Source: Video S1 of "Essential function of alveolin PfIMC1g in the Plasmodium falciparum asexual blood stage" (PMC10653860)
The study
The authors deplete PfIMC1g, a cytoskeletal intermediate filament-like protein of the parasite's subpellicular network, and examine what it does in blood-stage parasites growing in human red blood cells. In the inducible knockdown line, parasites with anhydrotetracycline (+ATc) make PfIMC1g; without it (-ATc) they are depleted.

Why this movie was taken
To look at live parasites inside red blood cells soon after entry. Invasion was limited to a 3 h window, then cells were settled on glass at 37°C. Red blood cells with a single Hoechst-positive nucleus, no attached extracellular parasite material and no visible hemozoin were chosen, then filmed by DIC only (greyscale, no fluorescence) every 30 s for 30 min. Clock is MM:SS. The first and last frames show different fields, so the file probably joins a +ATc and a -ATc clip, with the clock restarting; their order is not certain, as these two frames carry no condition label. No scale bar is visible in them.

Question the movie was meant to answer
How do the shape and movement of a newly internalised parasite behave over half an hour, and do they differ with and without PfIMC1g?

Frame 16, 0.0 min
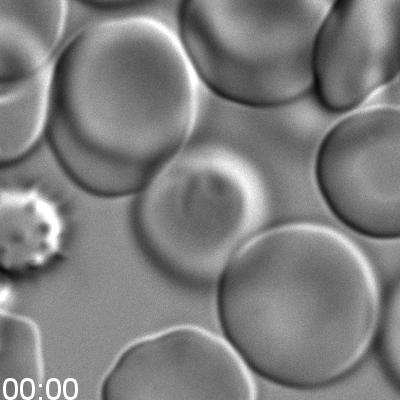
A newly invaded red blood cell probably sits at the centre of this field, with a young *Plasmodium falciparum* lodged in its thin, dimpled middle. A faint patch there, with two darker indentations along the host's inner rim, is the likeliest parasite, although DIC shows only optical gradients and the Hoechst signal used to choose the cell is not displayed. The host keeps a smooth, round outline, with no hemozoin visible, as expected before much haemoglobin has been digested.

The card that opens the clip labels it "WT (+ATc)", so this parasite should be making PfIMC1g and serves as the control. From other work, a merozoite enters inside a parasitophorous vacuole, then dismantles its inner membrane complex, the flattened sacs beneath its plasma membrane. Alveolins such as PfIMC1g belong to a filament network lining those sacs, which gives the invasive cell mechanical strength (PMC4200347). Control parasites then usually become amoeboid, most within about 20 min of entry (PMC12116788). The experiment asks whether having less PfIMC1g alters this remodelling or motility.

One still image cannot reveal movement, so this is only a starting shape. The neighbouring red cells are mostly smooth, but one is spiky, an echinocyte; invasion can cause this, but so can ageing or contact with glass.

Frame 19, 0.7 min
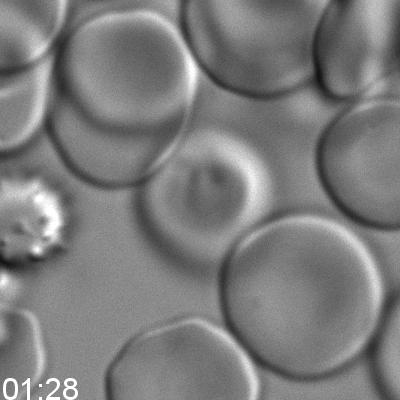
Over these first 88 s by the clock, the presumed parasite stays lodged in the thin centre of its host, and its outline may be shifting slightly. The indentations that mark it sharpen, and by 00:59 a further dark fleck lies beside them, toward the overlapping pair of red cells; by 01:28 it is back to roughly the starting pair. This could be a brief projection extended and withdrawn, as amoeboid early rings are known to do. However, the host's rim has also softened, so a change of focus could hide or mimic it, and I would not yet call it motility.

The host stays round and smooth, so nothing the parasite does visibly deforms its membrane skeleton. Meanwhile the upper cell of the neighbouring pair slides steadily off the one beneath it. Red cells have no motility of their own, so this is probably passive settling or fluid flow, and it shows that displacement alone is not evidence of parasite activity.

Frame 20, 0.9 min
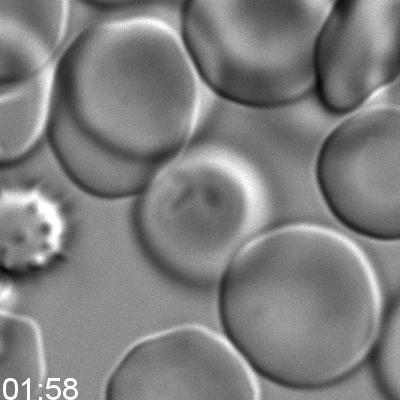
The presumed parasite is probably changing shape within its host, and the evidence is stronger than before. Its two dark marks move apart relative to the host's rim, and the one nearer the overlapping pair swings from nearly upright to slanted. Host rims also look crisper, so refocusing may explain the sharper contrast, but it explains the new angle and spacing less easily. A young ring that has lost its stiff merozoite shell could spread or bend like this within 30 s. Tilting of the parasite or flexing of the host's thin centre could look similar, and DIC cannot tell whether these marks bound one body or two.

The host itself stays round. Correcting my earlier "steadily", the upper red cell of the pair now slides back over its partner, toward the infected cell, and its side flattens beside the adjacent cell. That reversal still fits passive jostling of soft cells. The whole field also shifts together, so only movement relative to the host counts as parasite behaviour.

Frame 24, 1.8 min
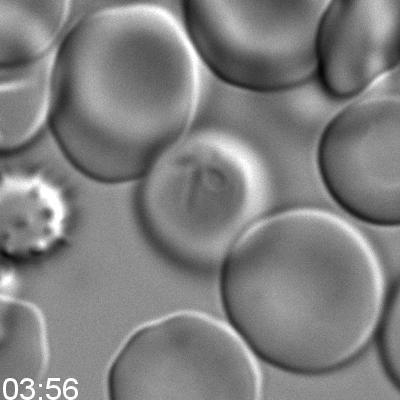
The presumed parasite now looks like a thin, multi-lobed cell remodelling within its host. The mark nearer the overlapping pair changes angle repeatedly; by 03:26 a fine curved process reaches toward the host's middle, and by 03:56 a long, straight dark line lies there. The other mark stays compact until 03:26, then shows a small ring-like outline at 03:56, which could be a rounded lobe or a cupped body seen face-on. Such variable, arm-like shapes fit an amoeboid early ring without a rigid cortex, probably reshaped by its own cytoskeleton, though DIC shows no molecular driver.

Refocusing probably sharpens the ring and line, but does not readily explain the changing angles. The third fleck, which I read as a projection extended and withdrawn, reappears in the same place at 02:27 and 03:56, so it may be a lasting part of the parasite moving in and out of focus.

The parasite changes form without crossing its host, which stays round. The lobes' connection remains unresolved.

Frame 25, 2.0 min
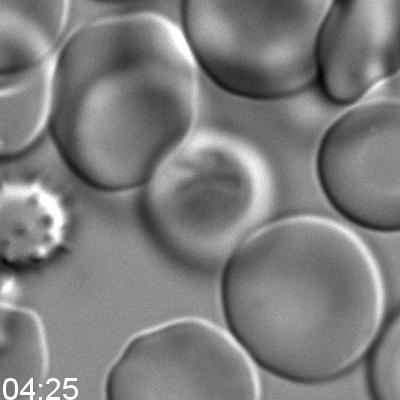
The presumed parasite has changed its whole layout within 30 s. The long straight line and small ring-like outline are gone, and a broad, shallow arc now lies across the host's middle, roughly at right angles to the old line. A thin, pliable ring could do this by drawing in its arms and spreading or bending into a curved sheet, so the line and ring look like transient postures rather than fixed parts. The fleck nearest the overlapping pair persists, faintly, which supports its being a lasting feature.

The host may contribute, however: its centre is more strongly shaded and its bright rim broader, as if the dimple had deepened, and the arc could be a fold of that dimple. Neighbouring rims stay about as sharp, so general refocusing is a weaker explanation. The host's outline remains round.

Beside it, the upper red cell slides further over its partner, shifting its own dimple toward the infected cell, probably passively.

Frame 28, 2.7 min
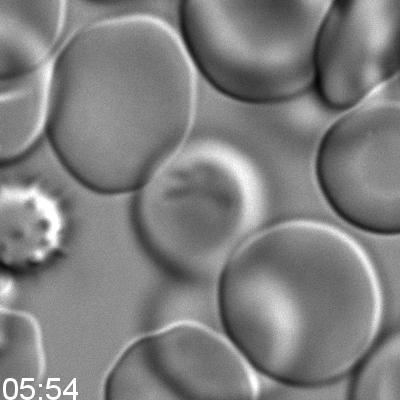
The presumed parasite is still flexing, but it now keeps one basic layout: an arched body across the host's middle, with the persistent fleck beside it. The arch steepens at 04:55, nearly vanishes into faint slanted streaks at 05:24, and returns at 05:54 as a wavy band with a thicker, darker far end. A pliable ring bending and redistributing its cytoplasm could do this. Because the arch comes back, its disappearance more likely reflects tilting or blur than disassembly, and a fold in the host's dimple remains possible.

The "pair" beside it now resolves into a single smooth oval cell as the overlapping contour slides away, so the upper cell has probably drifted off, consistent with passive flow. Other blurred contours appear over cells farther away, suggesting that loose red cells are passing above. One may cause the brief bright shoulder on the infected host at 04:55, which I would not read as deformation by the parasite. The host is otherwise round.

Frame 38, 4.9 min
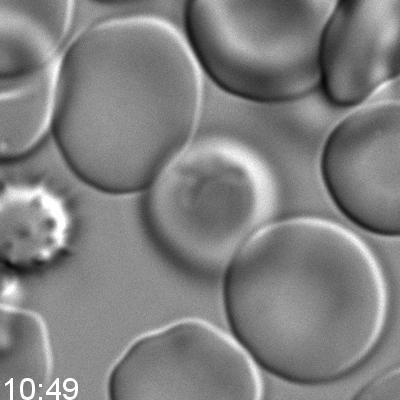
The presumed parasite keeps remodelling in place, alternately reaching jointed arms across the host's thin centre and drawing them back. By 06:23 all but a short, curved arm has gone, yet 30 s later a forked arch spans the centre again. It becomes several arms by 07:22, and by 08:21 a long, near-upright process with short side branches. A forked form returns at 08:51, fainter at 09:20 and strong at 09:50, its arms meeting at one junction, which suggests a single branched body. By 10:49 the arms have pulled back toward the oval cell, leaving one short, curved arm and a bare dimple, much as at 06:23. The arch is therefore one recurring posture, not the stable layout I suggested earlier.

Neighbouring rims stay equally crisp through both withdrawals, and loose red cells clear the nearby hosts by 08:21 while the reshaping goes on. That weakens refocusing and passing cells as the cause and favours amoeboid activity, probably driven by the parasite's own cytoskeleton; local tilting or flexing of the host's centre remains possible. In other work, control rings likewise move limbs attached to a central body while hardly changing position (PMC12116788). This parasite gains no clear ground across its host, which stays round without visible hemozoin.

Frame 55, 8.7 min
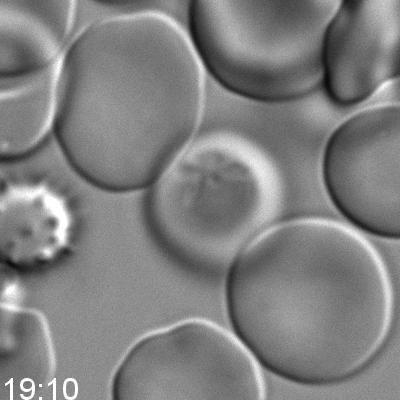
The presumed parasite keeps extending and reshaping slender arms, with no sign of settling by 19 min. It is still drawn back at 11:18, the whole field falls out of focus at 11:48, and by 12:17 it is forked, with a finger-like process and a curved arm. The finger slants, then hooks at 15:14, and by 16:13 is short and angled with a distinct tip. At 17:42 it is branched again, with a long arm reaching across the dimple, and by 19:10 short arms radiate from a small dark centre. The refocusing means the change from 11:18 to 12:17 is weak evidence alone, but rims elsewhere in this stretch stay crisp while the arms change, so amoeboid remodelling, probably driven by the parasite's cytoskeleton, remains the best reading. The arms keep arising on the dimple's side nearest the oval cell, so the parasite changes shape more than position.

The host's rim brightens briefly at 15:44 and 16:13 with no loose cell visible, so my passing-cell explanation for 04:55 is less secure; host flexing or an arm pressing nearby could also do this.

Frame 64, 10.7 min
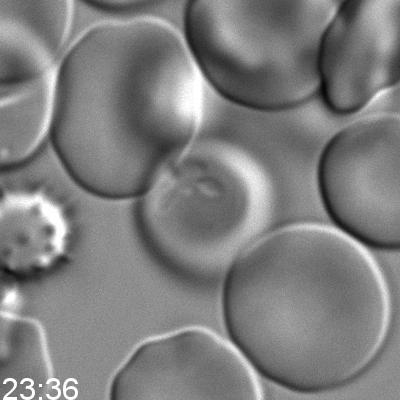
The presumed parasite first spreads broader, blunt lobes across the dimple, then draws them back toward the oval cell. By 19:40 its radiating arms include an oval lobe with two edges; that lobe weakens at 20:09, returns at 20:39 beside a blunt finger, and persists to 23:36, outlasting most earlier postures as it turns and thickens. Some dark lines I called slender arms may therefore be the edges of flat lobes. The finger fades at 21:08, returns strongly by 22:36, and by 23:06 has left the centre for the host's inner rim. A soft ring could hold one lobe while its cytoplasm shifts among others, though the oval lobe could also be a cupped region.

From 23:06, dark, curled processes gather where the host meets the oval cell, and by 23:36 one reaches that contact. It may press on the host membrane, but overlap of the two cells could look the same, so I would not infer deformation or exit.

The bright bulge suddenly over the oval cell is probably a loose cell passing above, though bending of that cell is possible.

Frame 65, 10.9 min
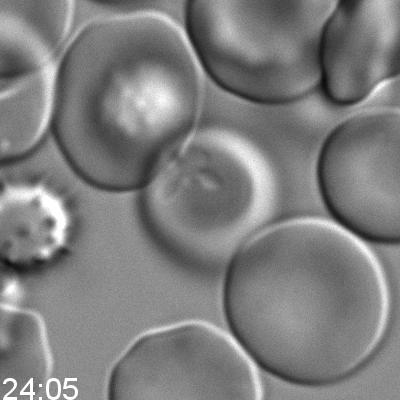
The presumed parasite holds its oval lobe in place while its thinner parts rearrange around it. In these 29 s the lobe narrows and tilts slightly but stays recognisable. The dark arc between it and the host's rim fades, and faint slanted streaks strengthen on the other side, toward the part of the inner rim below the oval cell. A soft ring could do this by drawing in one thin lobe as it spreads another, with more of its cytoplasm perhaps held in the steadier lobe; tilting in and out of focus could look similar.

The curled processes at the contact with the oval cell weaken while the overlap of the two cells remains and the host stays round, so there is still no evidence of pressing or exit.

The bright bulge has moved from the oval cell's edge to its middle and looks mottled, while that cell's outline barely changes. This strengthens the passing-cell reading over bending; the mottling suggests a spiky, out-of-focus echinocyte, carried passively.

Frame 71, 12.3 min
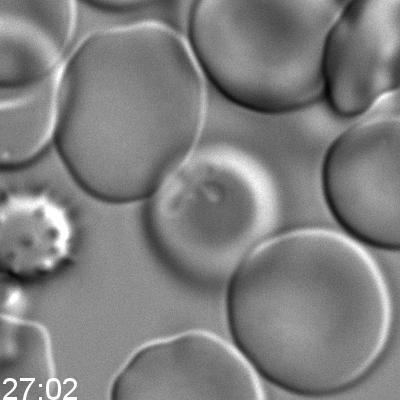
The presumed parasite keeps one multi-lobed layout for about three minutes, bending it rather than rebuilding it. At 25:04 a continuous arched band joins the oval lobe to the streaks beside the host's inner rim, and, like the jointed arms seen earlier, supports these marks belonging to a single body. The band breaks up by 25:34, while the oval lobe swings from nearly level to steeply slanted by 27:02 and the rim-side streaks sharpen into a blunt finger. Probably a thin bridge of cytoplasm between thicker lobes flexes in and out of focus as the soft cell bends, though it may also thin. The lobe's turn against steady neighbouring rims still favours amoeboid movement over refocusing.

The pace has slackened, however. Successive frames now resemble one another much more closely than when arms swept the dimple, and no arm reaches past the host's middle. The parasite has drawn together on the side nearest the oval cell, without crossing its host.

The bright bulge is gone from the oval cell by 24:35, just as the host is strongly shaded in that frame only; both cells then look normal. A loose cell drifting overhead explains this, and makes that explanation for 04:55 more plausible again.

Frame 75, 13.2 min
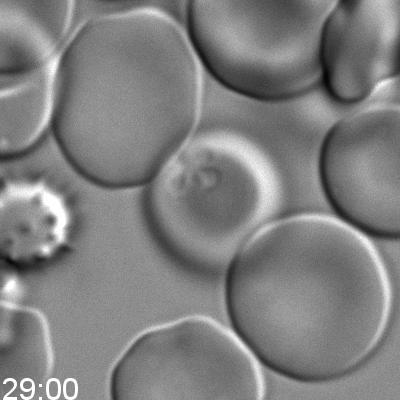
The presumed parasite rounds up its oval lobe while staying anchored on the same side of the dimple. The lobe tips back toward level by 27:32, slants again by 28:31, then shortens and broadens into a small ring-like outline at 29:00. This rocking makes the swing I described up to 27:02 look like a passing posture rather than a lasting turn. A soft early ring could be drawing the lobe in, or a thin cup could be tilting to face us; the similar outline at 03:56 suggests a shape it can revisit.

The blunt finger beside the host's rim shortens into small upright marks, while the flecks near the oval cell persist, so the parasite is probably adjusting its lobes, not retracting them all. Near the half-hour mark it still changes shape, but more slowly and within a smaller area than when its arms crossed the dimple, and its host stays round without visible hemozoin. This fits a pliable young ring passing through a quieter spell. As the +ATc control, it shows what a ring making PfIMC1g can do, but alone it cannot show what PfIMC1g contributes.

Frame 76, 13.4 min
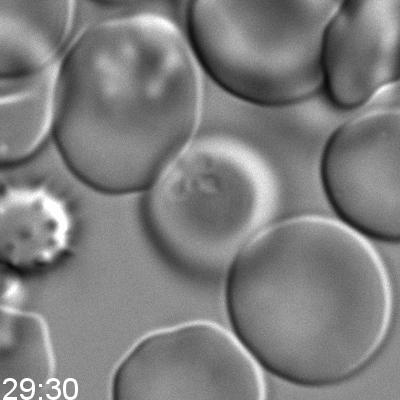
The presumed parasite largely holds its posture over these 30 s: the rounded lobe stays beside the small upright marks, with the faint flecks still near the oval cell. The lobe's ring-like outline looks slightly flatter and less crisp. A soft lobe settling or tilting could explain that, but so could a small focus change, so I would not count it as a new movement. The whole field shifts together and the parasite keeps its place relative to the host's rim. This hold extends the slower activity of the last few minutes, which suggests that remodelling comes in active and quieter spells; the clip ends before showing whether long arms would return.

The large change is over the oval cell, where blurred, mottled patches appear while that cell's outline stays nearly the same. They resemble the earlier mottled bulge, so another loose cell, possibly a spiky echinocyte, is probably drifting above it. A sudden change inside the oval cell is less likely, and nothing links the patches to the parasite.

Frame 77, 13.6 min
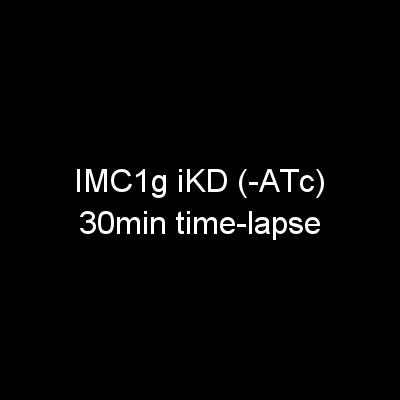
The PfIMC1g-depleted condition comes next. This title card shows no cells, but its "IMC1g iKD (-ATc)" label introduces the following clip, as the opening card introduced the first one as "WT (+ATc)". The first host and parasite were therefore the control.

The half hour of bending, branching and lobe formation is then a baseline: a young ring making PfIMC1g can change shape repeatedly, with a quieter spell at the end, without clear travel across its host. Restless remodelling alone would therefore not be a sign of depletion.

Two outcomes are worth comparing. If the alveolin network is already gone or irrelevant after entry, the depleted parasite should behave much the same. If the network helps the new ring keep its form or complete its transition from merozoite, that parasite may look misshapen, spread differently or move less. One parasite per condition could only illustrate such a difference, since individual rings vary: in other work about 65% of control parasites looked amoeboid roughly two hours into the experiment (PMC12116788), so a round one is not in itself abnormal.

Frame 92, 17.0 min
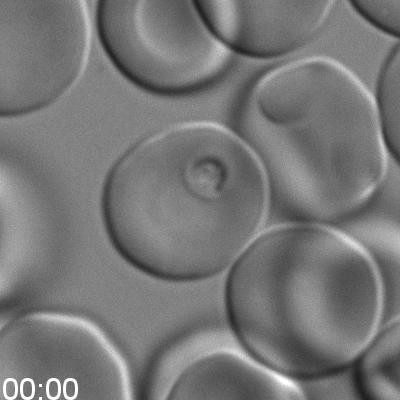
The presumed PfIMC1g-depleted parasite starts its half hour as a compact, rounded body, about a quarter of its host's width and off-centre toward the folded neighbouring red cell. Its nearly closed outline has a strong crescent on one side, a small notch at the crescent's end and some relief inside. That suits a disc- or cup-shaped early ring, and the inner relief could be its nucleus or a cup's hollow. Its shading runs opposite to the host's rim, as expected if the parasite has displaced dense haemoglobin with less refractile cytoplasm.

The +ATc parasite was mostly spread and lobed, with only brief ring-like outlines. Depletion could hold this one round, but so could a younger age within the 3 h invasion window or a passing posture. A deeply dimpled host also obscured the first parasite, whereas this flatter host shows its parasite clearly. Roundness alone does not show a defect; what matters is whether it spreads, branches or travels.

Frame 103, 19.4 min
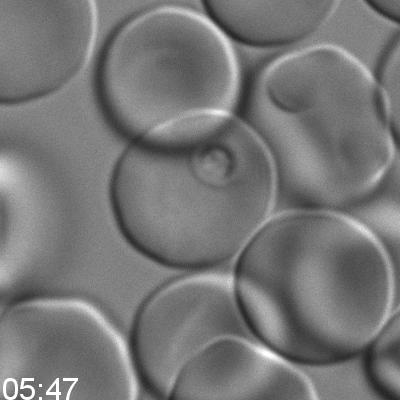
The presumed PfIMC1g-depleted parasite stays compact and rounded for almost six minutes. Its strong crescent, pale opposite edge and inner relief all persist, and it keeps the same place relative to the host's rim. The crescent's hooked end softens and the outline looks more evenly circular, which could be slight rounding or tilting. Over a similar period the +ATc parasite rearranged repeatedly, sometimes within 30 s.

This stillness is not what simple softening would predict: losing a stiffening network might be expected to make a parasite floppier. Depletion may instead hinder spreading or the shift out of the rounded form, but a younger parasite, ordinary variation or confinement by a host without an obvious dimple could also explain it.

A loose red cell slides over the host, briefly backs off, then overlaps it further until its edge reaches the parasite. The parasite holds its shape throughout, so this passive contact does not visibly disturb it.

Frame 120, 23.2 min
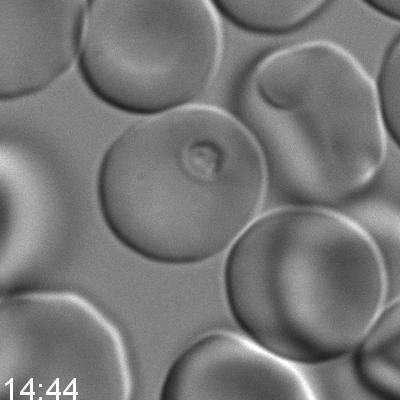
The presumed PfIMC1g-depleted parasite remains a compact disc or cup at almost 15 min, with no arms, lobes or travel relative to its host's rim. The overlapping red cell slides off by 06:50 and then only touches or barely overlaps the host's edge, yet the parasite neither spreads nor moves once clear, so that cell was not what kept it round.

Activity is limited to its interior: a dark pit in the hollow inside the crescent changes slightly between frames, and by 14:44 small bumps show beside it. The crescent keeps nearly the same extent, just under half the outline. The parasite could be rocking a cupped body or shifting its nucleus and cytoplasm, but small focus changes could do the same.

By this age in its clip, the +ATc parasite had branched and drawn back repeatedly. The growing contrast fits depletion impairing the change from a rounded to an amoeboid form, perhaps through poor cortical remodelling. A younger parasite or normal variation remains possible. The host stays smooth, without visible hemozoin.

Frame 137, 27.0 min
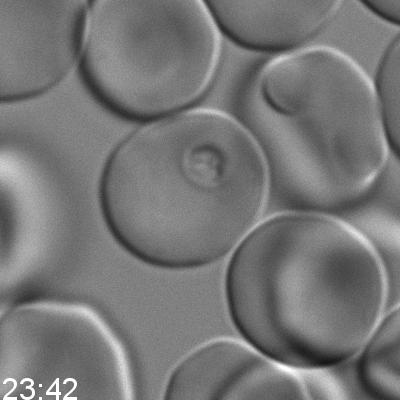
The presumed PfIMC1g-depleted parasite stays in one compact disc or cup form for a further nine minutes, making almost 24 minutes without an arm, a lobe or travel across its host. Its crescent keeps nearly the same extent. Inside it, the single dark pit weakens from about 16 min and several small bumps become more evident. Slight rocking, slow movement of nucleus and cytoplasm, or focus could explain this, but it is not the start of spreading.

So long a hold is hard to call a passing posture: the +ATc parasite's holds were much shorter, and even its quieter last minutes kept a lobed form. This fits depletion blocking the switch from rounded to amoeboid form, perhaps because the cortex is remodelled poorly. Youth alone is a weaker explanation now, since control parasites in other work usually become amoeboid within about 20 min of entry (PMC12116788). A normal round spell remains possible, and so does a damaged or dying parasite, since DIC gives no measure of viability.

Neighbouring red cells jostle and overlap one another, probably passively, while the host stays round and without visible hemozoin.

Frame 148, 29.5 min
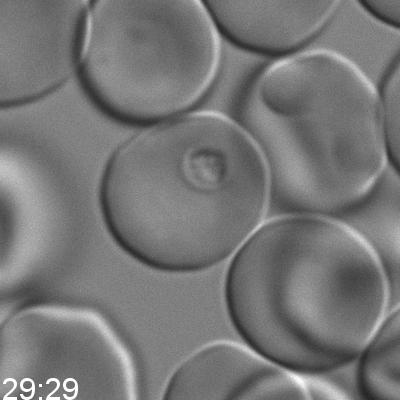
The presumed PfIMC1g-depleted parasite reaches 29:29 still as a compact disc or cup, without an arm, a lobe or travel relative to its host's rim. Its inside does change, slowly: the dark pit so clear in the first half is no longer distinct, the relief is more evenly spread, and the crescent's hooked end weakens. Its contents may be shifting or the cup tilting, although a slow focus drift could contribute.

The larger change is in a neighbouring red cell touching the host: its dimple shifts away from the host and its shading changes, probably through passive tilting or membrane flexing. The sample is therefore mechanically active, yet the parasite keeps its form.

Across their half hours, the +ATc parasite remodelled repeatedly and this one held round. Depletion may impair cortical disassembly or its coupling to the parasite's cytoskeleton after entry, but DIC shows neither. This parasite has now been inside its host for at least 29 min, longer than control parasites usually need to become amoeboid (about 17.5 min on average in other work, PMC12116788), so extreme youth is unlikely. A dying parasite or normal variation remains possible, so this pair illustrates a difference without establishing its cause.

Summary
A merozoite that enters a red cell dismantles its rigid cortex and becomes a ring. In other work, control parasites usually turn amoeboid within about 20 min of entry (PMC12116788). Alveolins such as PfIMC1g normally support the merozoite's cortex.

In the first clip, labelled WT (+ATc), the presumed parasite reshaped repeatedly within its dimpled host, probably driven by its own cytoskeleton. It went from two marks (00:00) to a line and small ring-like outline (03:56), then arches and branched arms that reached across the dimple and drew back, as at 06:23 and 10:49. Blunt lobes followed from 19:40. From 23:06 it drew together on the side nearest the oval cell and slowed, and its oval lobe rounded up at 29:00. It made no clear journey across its host.

In the clip labelled IMC1g iKD (-ATc), the parasite stayed a compact disc or cup from 00:00 to 29:29. Only its inside changed, a dark pit fading in the second half. Both hosts stayed largely round, without visible hemozoin, while neighbouring red cells slid passively.

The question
The movie answers this partly. The +ATc parasite often changed layout within 30 s: frames 30 s apart matched with a median correlation of about 0.3 from 4 to 19 min, and 0.8 after 25 min. The -ATc parasite stayed at about 0.94 throughout and shifted by no more than about 2% of its host's width. Neither clearly travelled, so the difference lies in shape change. It fits PfIMC1g being needed for the rounded-to-amoeboid transition, and argues against depletion simply making the parasite floppier.

The cause is not established: there is one parasite per condition, exact ages are unknown, the hosts differ in shape, and viability was not measured. The first parasite's outline was partly confused with its host's dimple, and 11:48 is out of focus. By the end the -ATc parasite was at least 29 min old, so extreme youth is unlikely, but normal parasites can also be round.

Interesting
1. From about 10:49 the +ATc parasite's arms kept arising on one side of the dimple. In other work limbs attach to a central body that hardly moves (PMC12116788); here the vacuole or host shape may hold it. Confidence is moderate for the pattern, low for the cause. Tracking membrane-labelled parasites in 3D, in dimpled and osmotically sphered hosts, would separate these.

2. The +ATc parasite alternated rapid reach and withdrawal with a slower final spell, and ring-like outlines appeared at 03:56 and 29:00. It may cycle between extended and compact states, rather than leave one once. Confidence is moderate for the slowing, low for a rounded state, because tilting could mimic this. Longer, fast volumetric imaging with actin or myosin inhibitors would test it.

3. The -ATc parasite's interior changed slowly while its outline held. Its contents may still move inside a cortex that resists spreading. Confidence is low, because focus drift could contribute. Labelling the inner membrane complex, nucleus and membrane potential, then restoring ATc, would test for retained cortex, viability and rescue; later growth would show whether it was merely delayed.

